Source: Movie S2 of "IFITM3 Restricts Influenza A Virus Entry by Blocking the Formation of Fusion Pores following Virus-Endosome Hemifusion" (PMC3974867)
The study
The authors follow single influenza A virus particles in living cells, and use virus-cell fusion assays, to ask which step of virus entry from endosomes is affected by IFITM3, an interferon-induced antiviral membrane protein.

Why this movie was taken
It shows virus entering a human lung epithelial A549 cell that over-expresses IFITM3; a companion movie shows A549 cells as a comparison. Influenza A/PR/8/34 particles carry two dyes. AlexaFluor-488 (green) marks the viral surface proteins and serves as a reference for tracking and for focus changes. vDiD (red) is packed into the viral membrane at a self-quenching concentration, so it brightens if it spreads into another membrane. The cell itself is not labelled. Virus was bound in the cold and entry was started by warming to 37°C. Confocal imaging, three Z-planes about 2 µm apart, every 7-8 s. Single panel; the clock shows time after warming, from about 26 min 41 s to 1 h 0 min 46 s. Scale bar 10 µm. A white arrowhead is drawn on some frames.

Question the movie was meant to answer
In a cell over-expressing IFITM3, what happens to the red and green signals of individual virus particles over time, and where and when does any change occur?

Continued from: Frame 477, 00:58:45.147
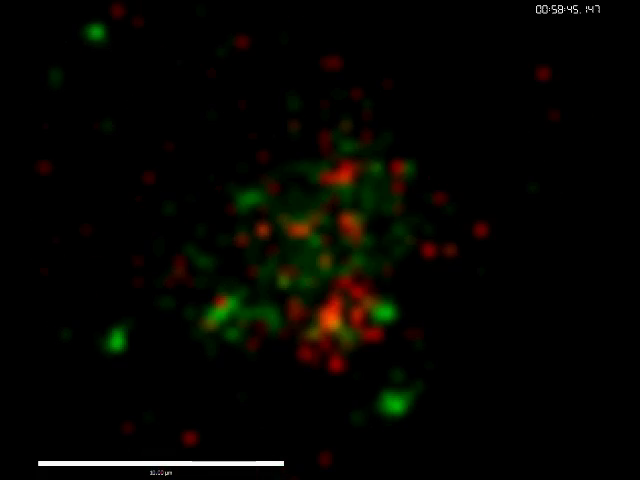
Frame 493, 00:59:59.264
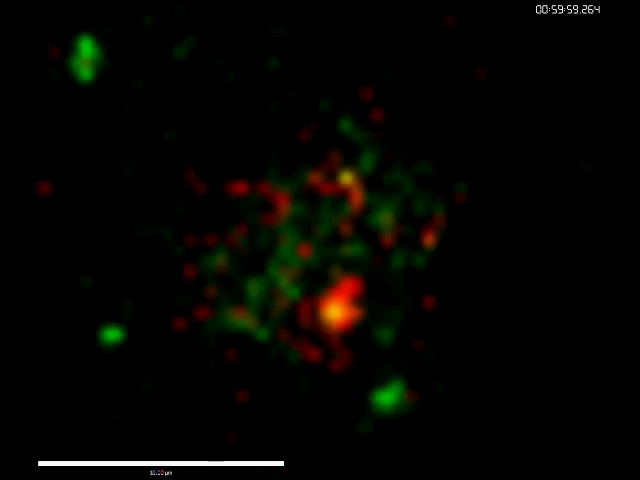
The marked endosome still retains its dequenched viral lipid, more than 25 minutes after the strong brightening, and the apparent break-up at 58 min 45 s reversed by 59 min 4 s, so the compartment had not fragmented. vDiD then stays compact and recovers most of the level lost since about 55 and a half minutes, so that dip was probably focus or reshaping and not lasting loss of viral lipid. In most later views the AlexaFluor-488 core lies at one side, with vDiD extending mainly toward the cluster's interior. The mean displacement is only about 0.2 µm, as it has been since the brightening, so it is a small asymmetry below the resolution limit. It could mean viral protein staying near the merger site while lipid spreads, or adjacent endosomes. The pore's state remains unknown.

The far-end compartment keeps overlapping dyes, clearest at 59 min 12-21 s, then loses its compact form. Its vDiD still exceeds its AlexaFluor-488 on average, so the earlier gain has not been lost. The edge virus fades by the end, perhaps by leaving focus, without lasting vDiD.

Outside the cluster, a second AlexaFluor-488 spot brightens beside an outlying virus by 59 min 12 s; their separation narrows from about 1.7 to 0.9 µm, suggesting local movement. The faint vDiD between them, seen only at the end, does not establish lipid mixing.

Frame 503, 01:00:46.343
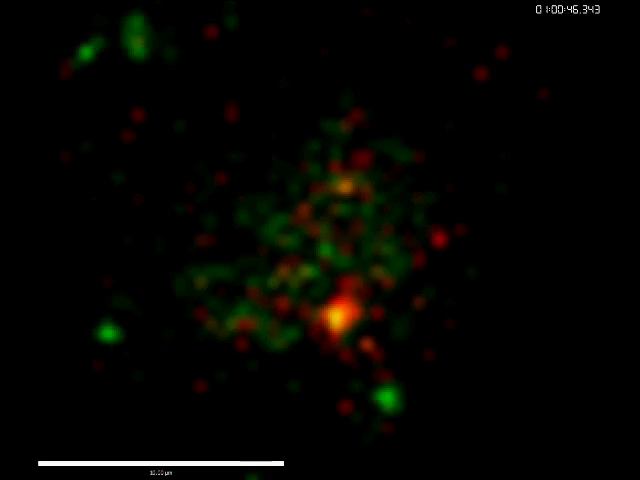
The marked endosome still holds its dequenched viral lipid at the end, more than 26 minutes after the strong brightening. Its AlexaFluor-488 core stays at the outer side while vDiD extends toward the cluster's interior, and both remain in one compartment. IFITM3 over-expression therefore did not prevent lipid merger for this virus. A hemifused state stalled before pore opening would fit, but full fusion could look the same, so the authors' fusion assays must decide.

The far-end compartment keeps vDiD with varying AlexaFluor-488 overlap in every view, so a second merger remains plausible. A mainly vDiD spot also recurs at the cluster's flank for about 47 s; without a quenched baseline, it could be another merged virus or a vesicle carrying the dye.

Outside the cluster, the two AlexaFluor-488 spots that had converged end about 2 µm apart, suggesting independent movement, unless one is a newly focused virus. None of the outlying viruses gains lasting vDiD, so they show no lipid mixing.

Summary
Influenza A virus is endocytosed and carried into acidic endosomes, where low pH refolds haemagglutinin and drives viral and endosomal membranes together. Lipid merger lets quenched vDiD dilute into the endosomal membrane and brighten; genome release needs a later pore, which neither dye reports.

From 26 min 41 s to about 31 min, the marked virus kept strong AlexaFluor-488 and weak, flickering vDiD. vDiD then crept up, climbed steeply from about 33 min 30 s, was half-risen near 34 min 12 s and levelled off by about 38 min at roughly four times its starting level. AlexaFluor-488 in the core stayed almost constant through this rise. A second AlexaFluor-488 spot about 2 µm away gained no vDiD and was last clear near 36 min. The marked compartment held both signals until 1 h 0 min 46 s, with a temporary vDiD dip of about a quarter between 55 min 30 s and 59 min and a slow fall in AlexaFluor-488, perhaps from bleaching. A shared outward and inward excursion of about 1 µm between 45 and 49 min suggests this side of the cell reshaped. A far-end compartment carried both dyes about equally until about 48 min, then vDiD rose from about 49 min 30 s to nearly twice AlexaFluor-488 and stayed there on average. AlexaFluor-488 spots outside the endosome-rich cluster never gained lasting vDiD.

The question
For the marked virus, vDiD rises between about 31 and 38 min in an endosome inside the cluster and stays high for more than 26 min after the strong brightening. AlexaFluor-488 persists beside or within it, with reversible dips. The 26 min 41 s, 34 min 21 s, 38 min 36 s and final frames show this best. The far-end compartment may be a second, smaller merger near 49 min 30 s, but it lacks a clearly quenched start. Other AlexaFluor-488 spots show no lasting vDiD.

The movie answers the question partly. It shows that IFITM3 over-expression did not prevent lipid mixing for one particle. Other work, using tagged IFITM3, found that influenza virus hemifuses inside IFITM3-positive endosomes but fails to release its content [PMC6347298]. A hemifused state stalled before pore opening fits here too, but full fusion could look the same, and one cell cannot give frequencies.

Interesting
1. vDiD strengthened over minutes: about 3.7 min from 10% to 90% of the rise, against about 1.3 min for the particle in the companion A549 movie. Slower dequenching in IFITM3-positive endosomes has been reported and may mean a tight hemifusion connection or several rounds of merger with intraluminal vesicles [PMC6347298]. Several viruses merging in turn is another possibility. Confidence is moderate for the slow rise here and low for its cause, since this compares one particle with one. Many single particles, with and without IFITM3, would test this.

2. The AlexaFluor-488 core sits slightly to one side of the vDiD from the brightening onward, by about 0.2 µm on average, with vDiD extending toward the cluster's interior. Viral protein may stay near the merger site while lipid spreads through the endosomal membrane. Confidence is low, because the offset is below the resolution limit and partly shared by the far-end compartment, so a small mismatch between the channels or adjacent endosomes could contribute. Labelled IFITM3 and a late-endosome marker, followed by correlative electron microscopy, could distinguish these.

3. Viral lipid stays concentrated in one compartment for over 26 min, without visible lasting transfer to neighbours. This endosome may exchange little membrane, or outgoing dye may be too dilute to detect. Confidence is moderate for retention and low for reduced trafficking. Photobleaching recovery and endosome-mixing assays, compared with control cells, would test it.

